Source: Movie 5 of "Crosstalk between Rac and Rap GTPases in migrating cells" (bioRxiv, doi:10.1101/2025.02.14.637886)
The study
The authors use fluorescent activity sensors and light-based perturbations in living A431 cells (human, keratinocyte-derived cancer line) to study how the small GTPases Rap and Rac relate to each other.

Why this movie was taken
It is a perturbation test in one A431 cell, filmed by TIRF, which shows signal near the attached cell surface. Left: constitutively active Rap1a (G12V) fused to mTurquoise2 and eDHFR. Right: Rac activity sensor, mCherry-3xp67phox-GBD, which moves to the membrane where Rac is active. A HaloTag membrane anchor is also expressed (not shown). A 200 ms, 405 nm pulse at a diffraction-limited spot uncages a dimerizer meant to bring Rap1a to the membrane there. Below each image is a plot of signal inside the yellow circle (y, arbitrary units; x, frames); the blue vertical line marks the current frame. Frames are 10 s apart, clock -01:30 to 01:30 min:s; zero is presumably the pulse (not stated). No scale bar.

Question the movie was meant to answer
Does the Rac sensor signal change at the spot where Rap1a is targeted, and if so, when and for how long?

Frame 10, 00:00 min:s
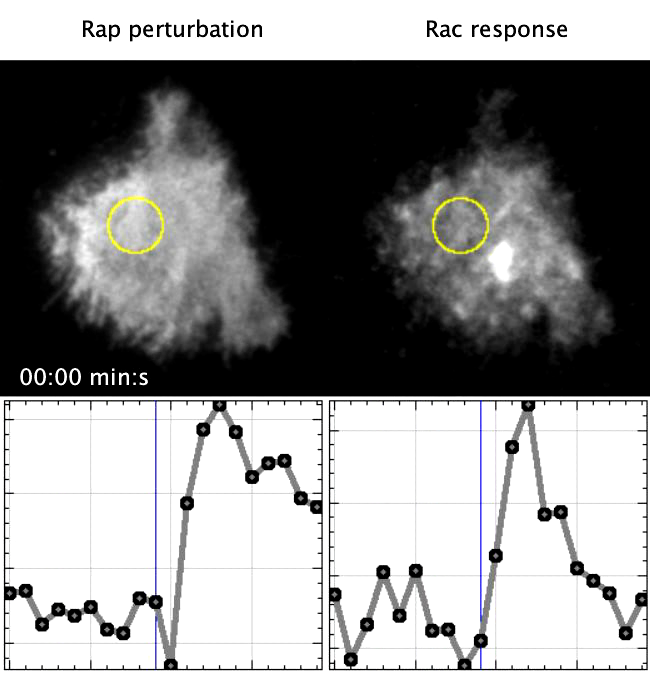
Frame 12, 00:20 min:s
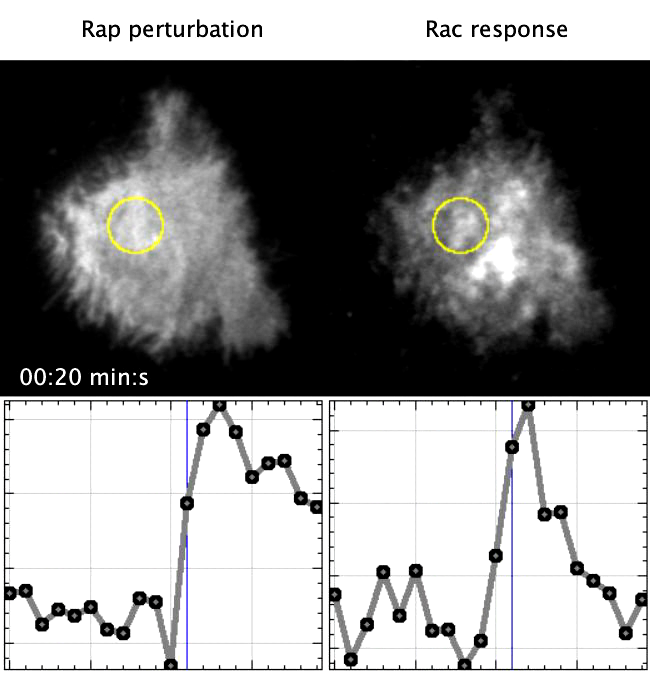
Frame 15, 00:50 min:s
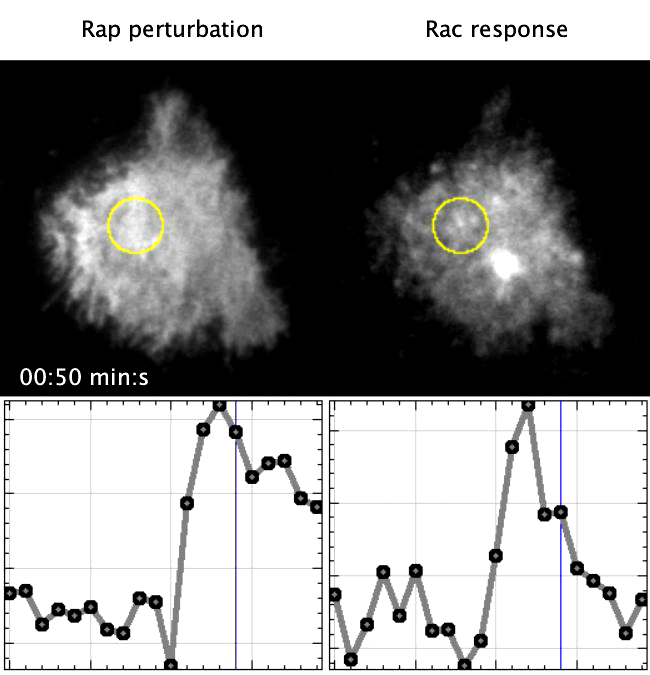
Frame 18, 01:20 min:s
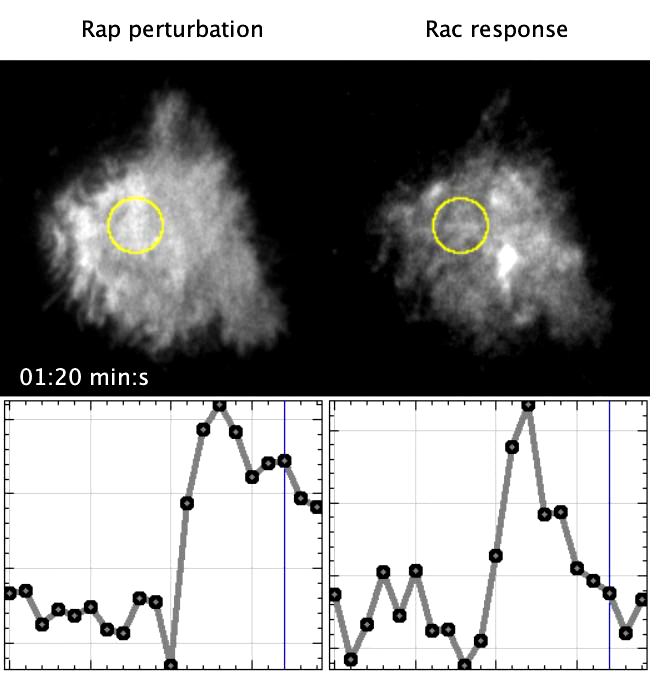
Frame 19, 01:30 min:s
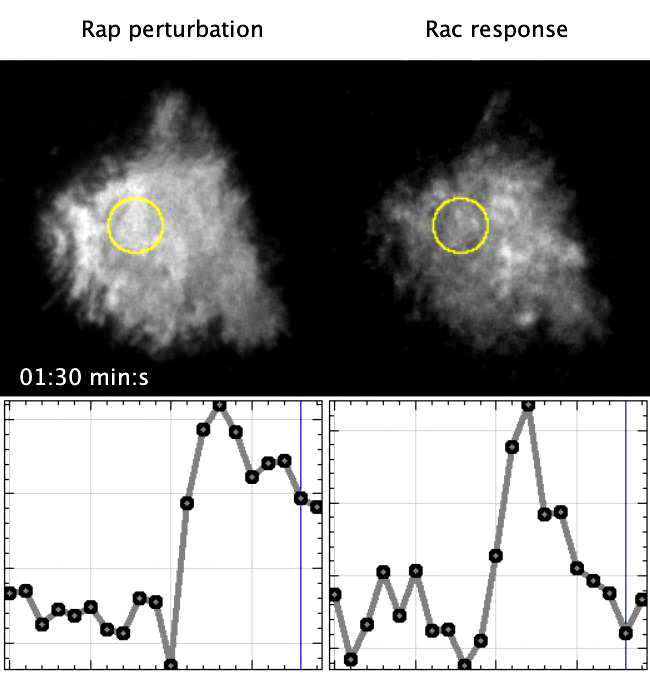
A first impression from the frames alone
Rac response ends while constitutively active Rap1a stays recruited; similar Rap1a levels accompany high and then baseline Rac. Seen: the Rap1a trace is about equal at 00:20 and 01:30, but Rac is near its peak at the first time and near its pre-pulse average at the second. Rac peaks at 00:30, one frame before the Rap1a maximum at 00:40. Established: G12V resists GAP-driven GTP hydrolysis, so loss of Rap1a activity should not end the response. Inference: Rac may respond to the rate of Rap1a arrival, or delayed inhibition (Rac GAP, Rho, GEF exhaustion) may give adaptation. Sensor fading could hide a small remaining excess.

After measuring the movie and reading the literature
Rac pulse fades while Rap1a stays recruited
When light pulls permanently active Rap1a to one spot of a cell's membrane, the Rac signal there rises and within about a minute and a half sinks back although Rap1a is still there, which the authors already plot as a cell average and explain as Rac being turned down.

What would prove the explanation is missing: no inhibitor was blocked, there is no volume ratio for this assay, and I found no inactive-Rap1a control. In this cell the fall of Rac alone is also not beyond chance: 1 of 8 separate positions elsewhere falls as much.

The observation itself is right, for 1 pulse in 1 cell. Inside the circle Rap1a signal is 6.5% above its pre-pulse mean at 00:20 and 6.3% above it at 01:30, while Rac is 22.5% and then 0.3% above its own. Rac peaks at 00:30, Rap1a at 00:40. The printed traces agree. The rise of Rac is firm: 0 of 257 overlapping and 0 of 8 separate positions rise as much.

How far Rac returns is open. The Rac image fades by about a tenth over the cell. Divided by distant cell area, late Rac is still 15-18% up, about half its peak; divided by a near ring it is 3% up. Between 00:20-00:30 and the last four frames it falls by 11-14% after normalisation, while normalised Rap1a is 13.4% up at 00:20 and 11.9% at 01:30.

The stronger evidence is the paper's own. Fig. 3d shows mean Rac back at zero by about 100 s with Rap1a still raised at 300 s; the caption gives 37 cells. The text says the same and infers rapid negative regulation of Rac, drawn in Figs 3i and 4d. That mean later drifts to about -10%, so fading or volume change may add to the return.

Movie 4 gives an analogy at spontaneous protrusions in 1 cell: Rap outlasts Rac in 2 of 2 large merged events, in 73% of sampled pixels and not in 27%. It is correlation, not a repeat of the perturbation.

Delayed inhibition of some kind is therefore the authors' reading, about 70% likely in A431 cells under this assay. Its route is untested. The group earlier saw Rac activating Rho and RhoA lowering Rac, which makes their Rho and Rac GAP proposal plausible.

The rate-of-arrival reading is unsupported: one step cannot separate it from feedback, feedforward or exhaustion. In HL-60 cells Rac answers a PIP3 step but hardly a ramp, and adaptation is lost when Rac output is blocked. Testing a Rap1a ramp would extend that known behaviour. In Dictyostelium, lasting expression of active RapA keeps Rac activation high, a reminder that complete adaptation to Rap should not be assumed elsewhere. The finding is ordinary follow-up material: real as seen, already in the paper.

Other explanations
1. Fading, sensor depletion or volume change exaggerates the return (about 20% as main cause; likely a contributor). For: reference area loses 9-12%, residue +15 to +18%; Fig. 3d drifts below zero. Against: most of the mean fall happens by 100 s, faster than the later drift; normalised Rac still falls 11-14%.
2. Spontaneous Rac flicker, or spill from the bright cluster beside the circle that was active before the pulse (about 15% for this cell's pulse, low for the mean). For: 1 of 8 separate positions falls as much; the ring rises 11-15%. Against: rise steepest at the centre (+32% at 0-8 px, +18% at 16-23 px), 0 of 257 positions rise as much; Fig. 3e differs from control (n=29 and 37, P<0.01).
3. Direct effect of 405 nm light (under 10%). For: Rac is already +6.7% at frame 11, and the Fig. 3d mean peaks at 10 s, when Rap signal reads about -7% (bleaching of mTurquoise2 could hide arrived Rap1a, inference). Against: Fig. 3e control near zero. What that control is, is not stated in the passages read; plain mCherry is an inference, and it would not test inactive Rap1a.
4. Response to the rate of Rap1a arrival: compatible, but a property of adaptation; one step cannot separate it from feedback, feedforward or GEF exhaustion.
5. Rap1a present but no longer effective or spread away (about 5-10%): the Rap ring also rises 5-7%.

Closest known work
Nearest: the source preprint 10.1101/2025.02.14.637886 (opened): same cell, finding and main interpretation. Nothing is left as new in the observation.
PMC10553818 (opened, passages): HL-60 cells; sustained PIP3 gives transient Rac, a slow ramp gives little or none, blocking Rac output makes it sustained. Same: Rac adapts under lasting input, rate dependence tested. Differs: PI3K/PIP3 input, latrunculin-treated cells; no Rap text found. Left as untested: whether Rac is rate-dependent for Rap1a.
PMC10724141 (opened, passages): same group; Rac activates Rho, RhoA lowers Rac, Rho adapts in A431 under constitutively active Rac1. Differs: no Rap1a input.
PMC3675359 (opened, passages): constitutively active RapA gives high Rac activation in Dictyostelium; RapA binds the Rac GEF GxcC. Differs: expression, not acute recruitment. This sustained expression does not show Rac return and sits uneasily with complete adaptation, in another organism.
PMC12874148 (not opened, search text): model of local negative Rac feedback.

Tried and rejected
Claiming that the fall is beyond chance in this cell: rejected (1 of 8 separate positions, 3.1-3.5% of overlapping ones). Claiming complete return or a residue: rejected, the answer depends on the reference. Pre-pulse detrending of the ratios leaves late values from +4% to +13%. Duplicate frames: none. Frame 11 Rap dip as purely local bleaching: it is cell-wide here, though the Fig. 3d mean also dips at 10 s. First marker detection merged points; template matching replaced it. Movie 4: alignment on the Rac maximum sharpens Rac, so only the before/after asymmetry is used, and events merge.

